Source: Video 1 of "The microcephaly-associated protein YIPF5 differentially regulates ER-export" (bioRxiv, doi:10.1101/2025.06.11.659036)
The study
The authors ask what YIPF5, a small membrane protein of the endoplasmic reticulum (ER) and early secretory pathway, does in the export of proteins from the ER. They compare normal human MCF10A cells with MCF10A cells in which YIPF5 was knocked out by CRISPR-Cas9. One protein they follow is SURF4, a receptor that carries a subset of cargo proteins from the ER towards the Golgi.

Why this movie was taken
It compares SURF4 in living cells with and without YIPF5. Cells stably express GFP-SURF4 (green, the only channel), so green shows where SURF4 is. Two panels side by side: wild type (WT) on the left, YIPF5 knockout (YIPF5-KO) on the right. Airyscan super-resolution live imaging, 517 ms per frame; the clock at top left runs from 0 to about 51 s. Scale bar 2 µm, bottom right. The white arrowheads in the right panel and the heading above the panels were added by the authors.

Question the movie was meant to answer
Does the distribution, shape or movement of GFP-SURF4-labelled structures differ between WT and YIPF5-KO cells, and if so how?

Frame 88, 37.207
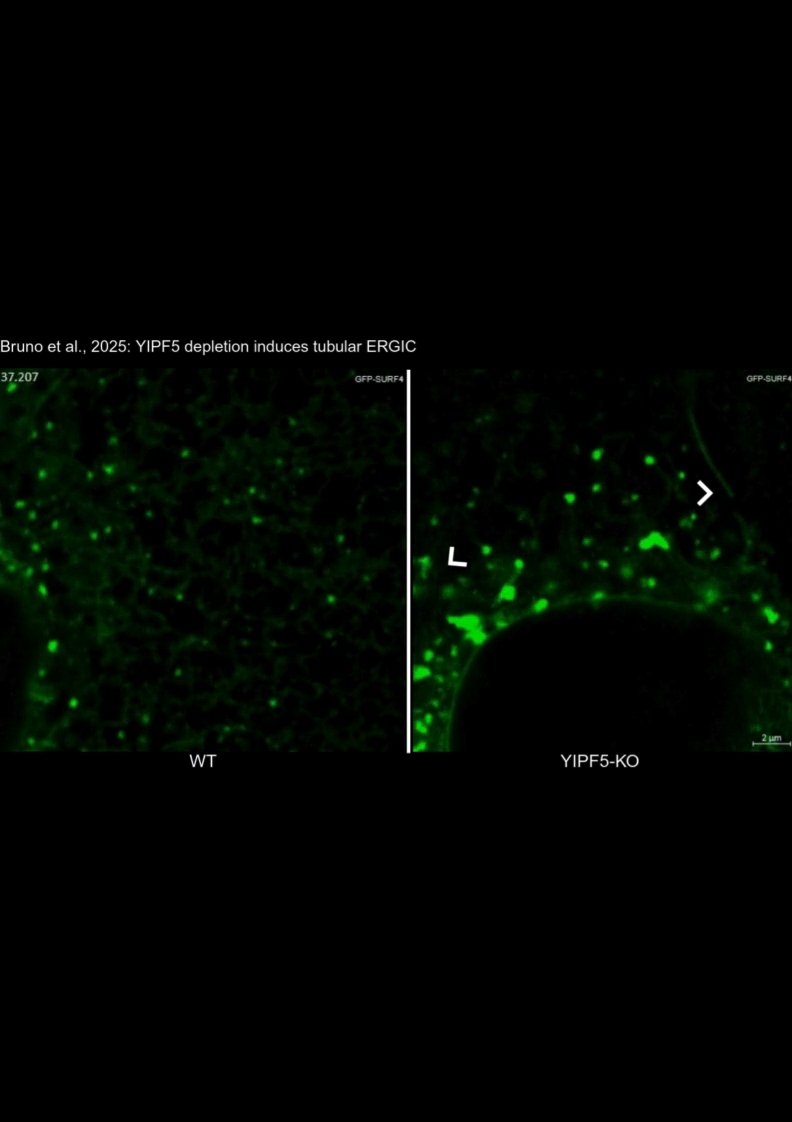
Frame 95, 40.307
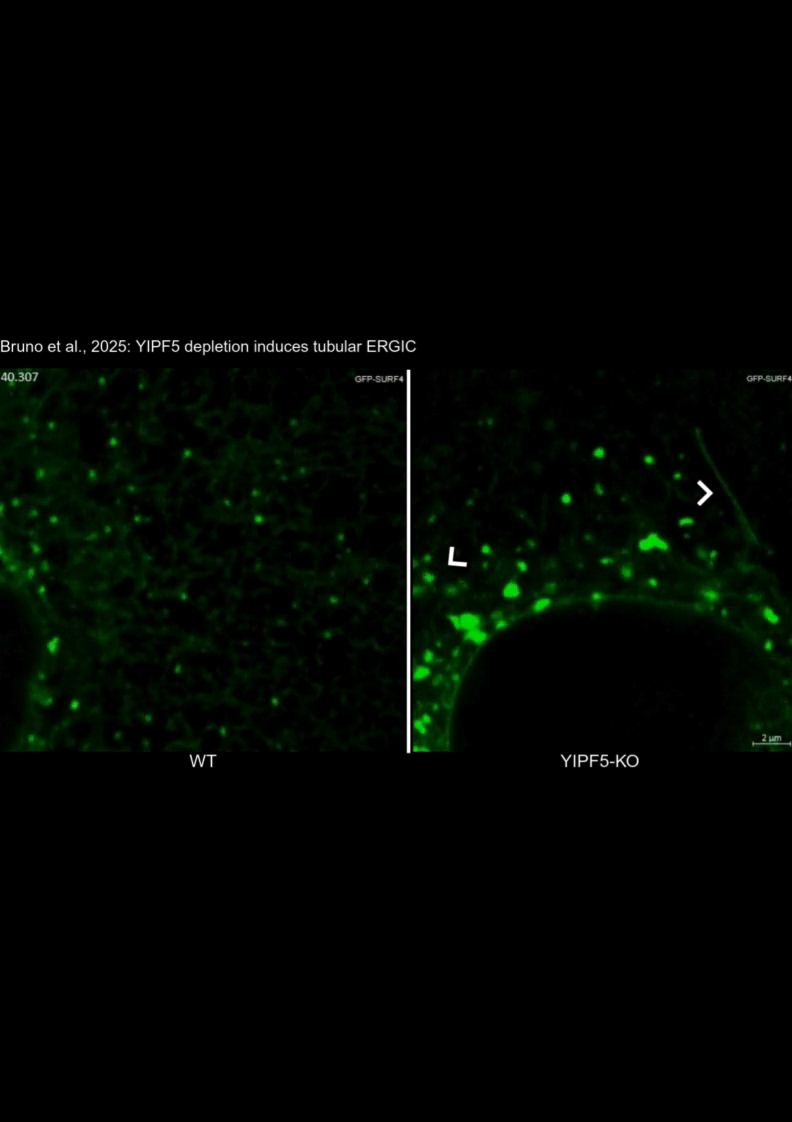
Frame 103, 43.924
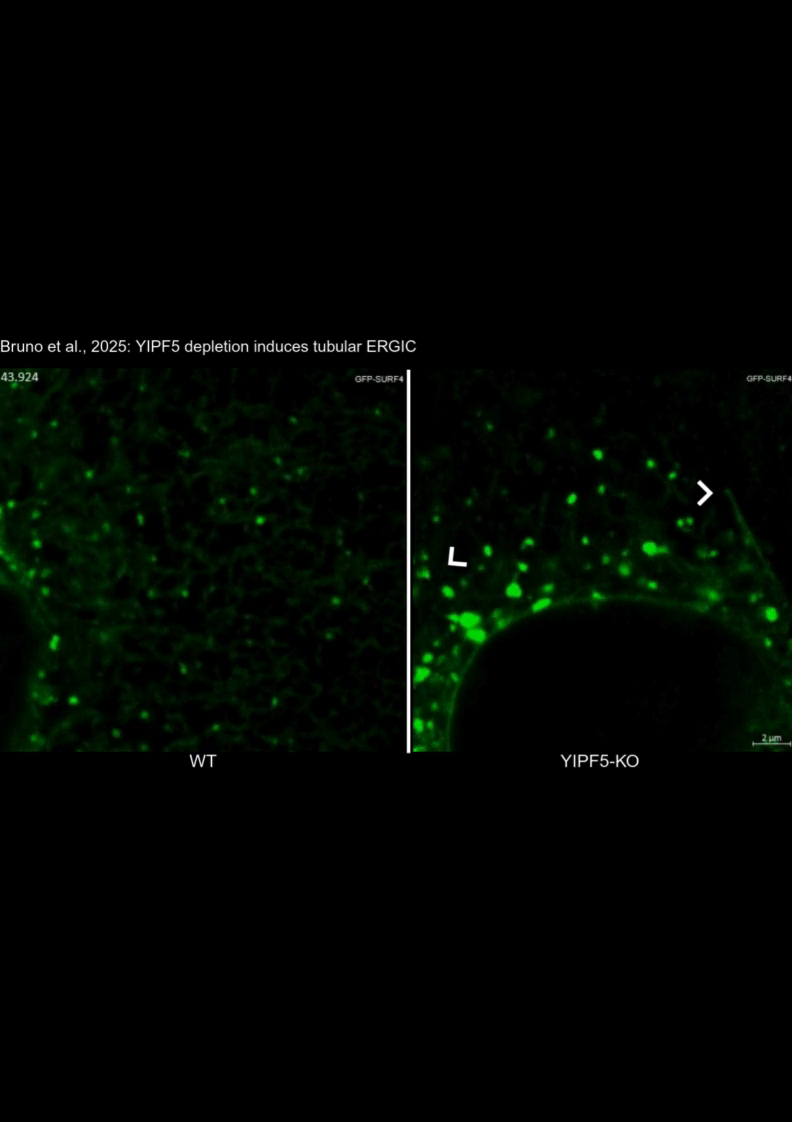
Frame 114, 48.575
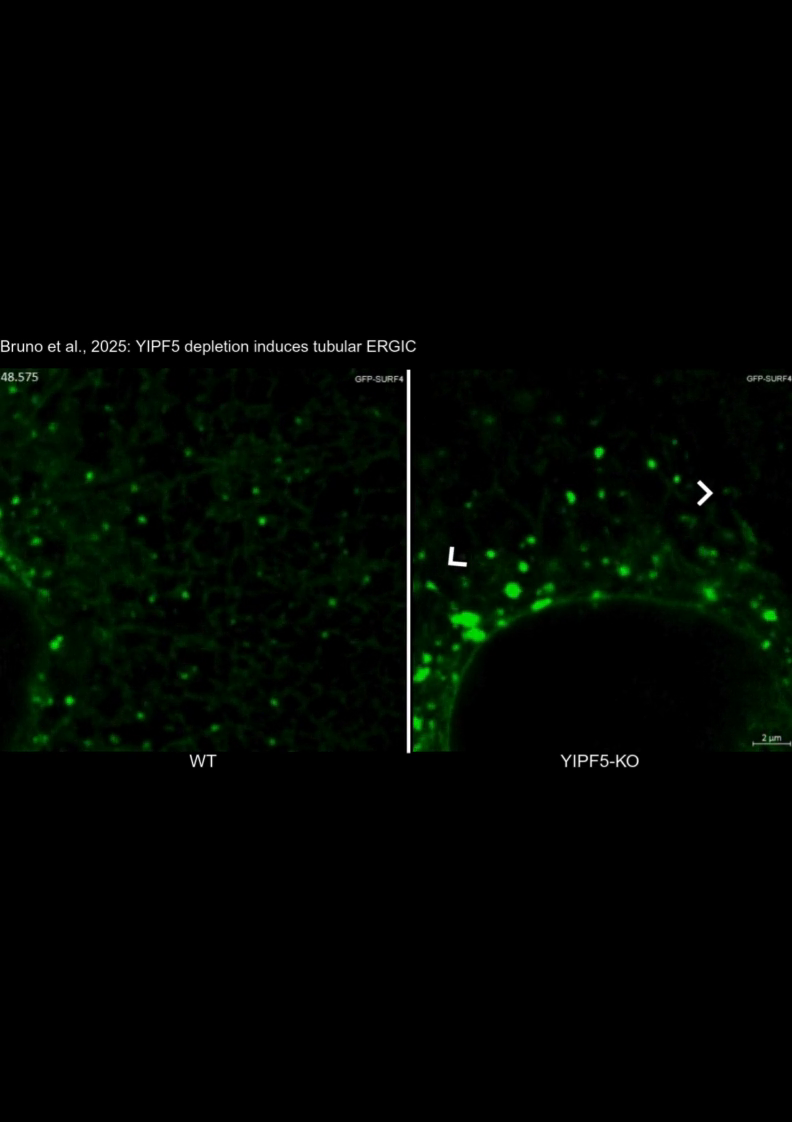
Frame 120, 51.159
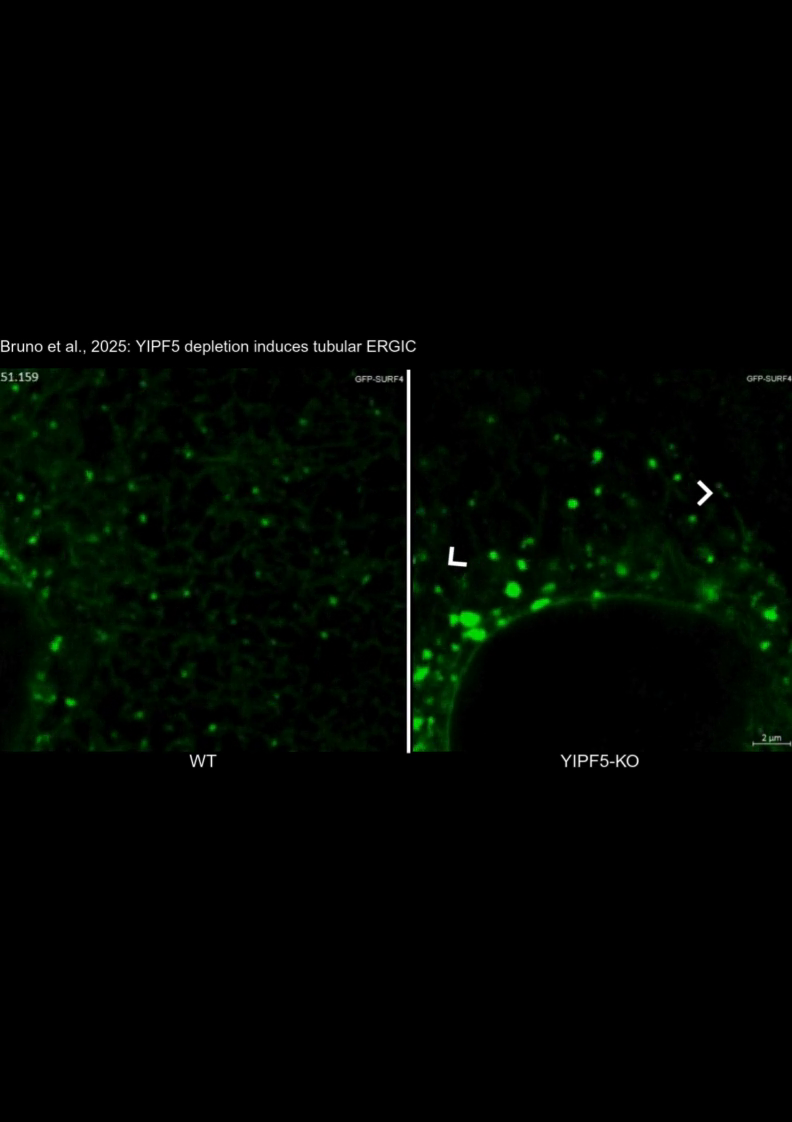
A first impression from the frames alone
A swollen SURF4 body may travel to the waisted reservoir and dock or fuse with it. Frames: the round body is sharp and bright again at 43.9-45.0 s (frames 103, 106). At 46.5 s (109) only a smaller spot lies near its place, shifted toward the waisted body. By 48.1 s (113) the old site is empty, and a distinct knob stands almost clear at the outer end of the waisted body. At 48.6 s (114) the knob is pressed against that body. The notes treat the knob as part of the waisted body and do not follow the round body after it refocuses. Inference: the knob may be the round body arriving over roughly 1-1.5 µm in about 3 s. Homotypic docking or fusion would then be one way the swollen reservoirs grow, and the knob would be evidence of joining, not budding. Caution: the outer end already had a fragmented tip at 45-46.5 s, which could round up into the knob while the round body leaves focus again.

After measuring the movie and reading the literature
The "arriving" SURF4 body is not the knob
Frame-by-frame tracking of this one event shows the bright round SURF4 body drifting toward its larger neighbour and fading, while the knob thought to be that body is already visible as a separate object, so the movie does not show the body arriving as the knob.

In this YIPF5-knockout cell the receptor SURF4 gathers in bright bodies. The first reader asked whether a round body travels to a larger "waisted" body beside the nucleus and appears there as a knob at 48.1 s, as evidence of joining. This is one event in one cell, seen in a single optical plane; whether SURF4 passed between bodies cannot be tested directly.

The description is partly right. The round body brightens by frames 103-106, moves about 0.75 µm toward the reservoir and dims. A knob stands almost clear of the reservoir at 113 and is joined again at 114.

The identity of the two fails. In 6 of 6 unique frames from 108 to 114, the body and the tip or knob are separate brightness peaks, although only weakly at 114. At frame 113, on which the claim rests, they are about 0.8 µm apart. The tip had also stood clear before: a thin neck occurs in 8 of 100 unique frames, and its deepest case, frame 108, precedes the knob. These are the frames that the first reader said would refute the idea.

Signal agrees. The body loses nearly all its measured fluorescence, yet the tip falls slightly, from 25045 +/- 896 to 23023 +/- 670, where a pasted body gives 35135-38717. The whole reservoir changes by about -1500, where a simulated addition of 12000 gives +7700. Clipping makes this second test weaker.

How the knob rounds up is less sure. A small spot below the tip vanishes between 111 and 112 as the tip brightens, which suggests it was taken in. But the joint signal drops a little afterwards, so overlap or focus loss of that spot is as possible.

Where the round body went is inferred. It had faded and recovered in place earlier, and six other bodies stayed steady, so leaving focus is the simplest account. Two findings speak against certainty: it did not widen as it dimmed in 108-112, and its remnant reaches the reservoir's edge at 114-115. A faint thread reaches its site from 109 on, but the spot at the thread's far end loses signal rather than gaining it. A handover at contact is not strictly excluded; nothing measured favours it.

The paper reports redistribution and tubules, and fusion between intermediate-compartment elements is already in published models. What remains is a correction: the knob is not the arriving body, and neither budding nor arrival is shown.

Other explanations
A. Round body becomes the knob: seen to be wrong, as both are resolved in 6 of 6 unique frames. About 1%.
B. Body, as a separate object, docks above the tip and passes SURF4 into the reservoir. FOR: remnant at the reservoir edge at 114-115; gap brightens (22 to 67), which blur between near objects also gives. AGAINST: no gain in the tip or the whole reservoir (change -1500 where a 12000 addition would show +7700; weaker if the clipped centre is much brighter than displayed). About 7%.
C. Body drains along a thin thread. FOR: from frame 109 a ridge about 15-20 grey levels high runs from an upper-left spot to the body's site, absent in the sampled frames 100, 105 and 107 and present in 7 of 7 sampled from 109. AGAINST: the upper-left spot also loses signal, 11185 (106) to 5013 (120), rather than gaining it. About 6%.
D. Body shrinks or disperses where it is: not separable from defocus; about 10%.
E. Bleaching or whole-field focus shift: rejected, six of six other bodies stable.

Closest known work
PMC6182704 (opened in passages), nearest: intermediate-compartment review, with models in which vacuolar, tubular and vesicular elements fuse homotypically. Same: the joining the first reader proposed would be expected behaviour. Differs: not SURF4 or YIPF5; and no joining is shown here. Left as new: nothing.
PMC10950332 (opened in passages): yeast ERGIC approaches and contacts ER exit sites. Differs in partner and organism.
PMC9929512 (abstract only): SURF4 review, tubular ER-Golgi transport.
PMC4976911 (abstract only): live Rab1b puncta and tubules.

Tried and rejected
Transfer into the tip with pasted-body control: no gain. Transfer spread through the reservoir with a clipped-spread control: no gain. Conservation of tip plus lower spot: small drop, not a clean merger. Width as a defocus test: not decisive, and does not favour defocus. Thread as a drain: ridge present, far spot loses signal. Bleaching or global focus: rejected.

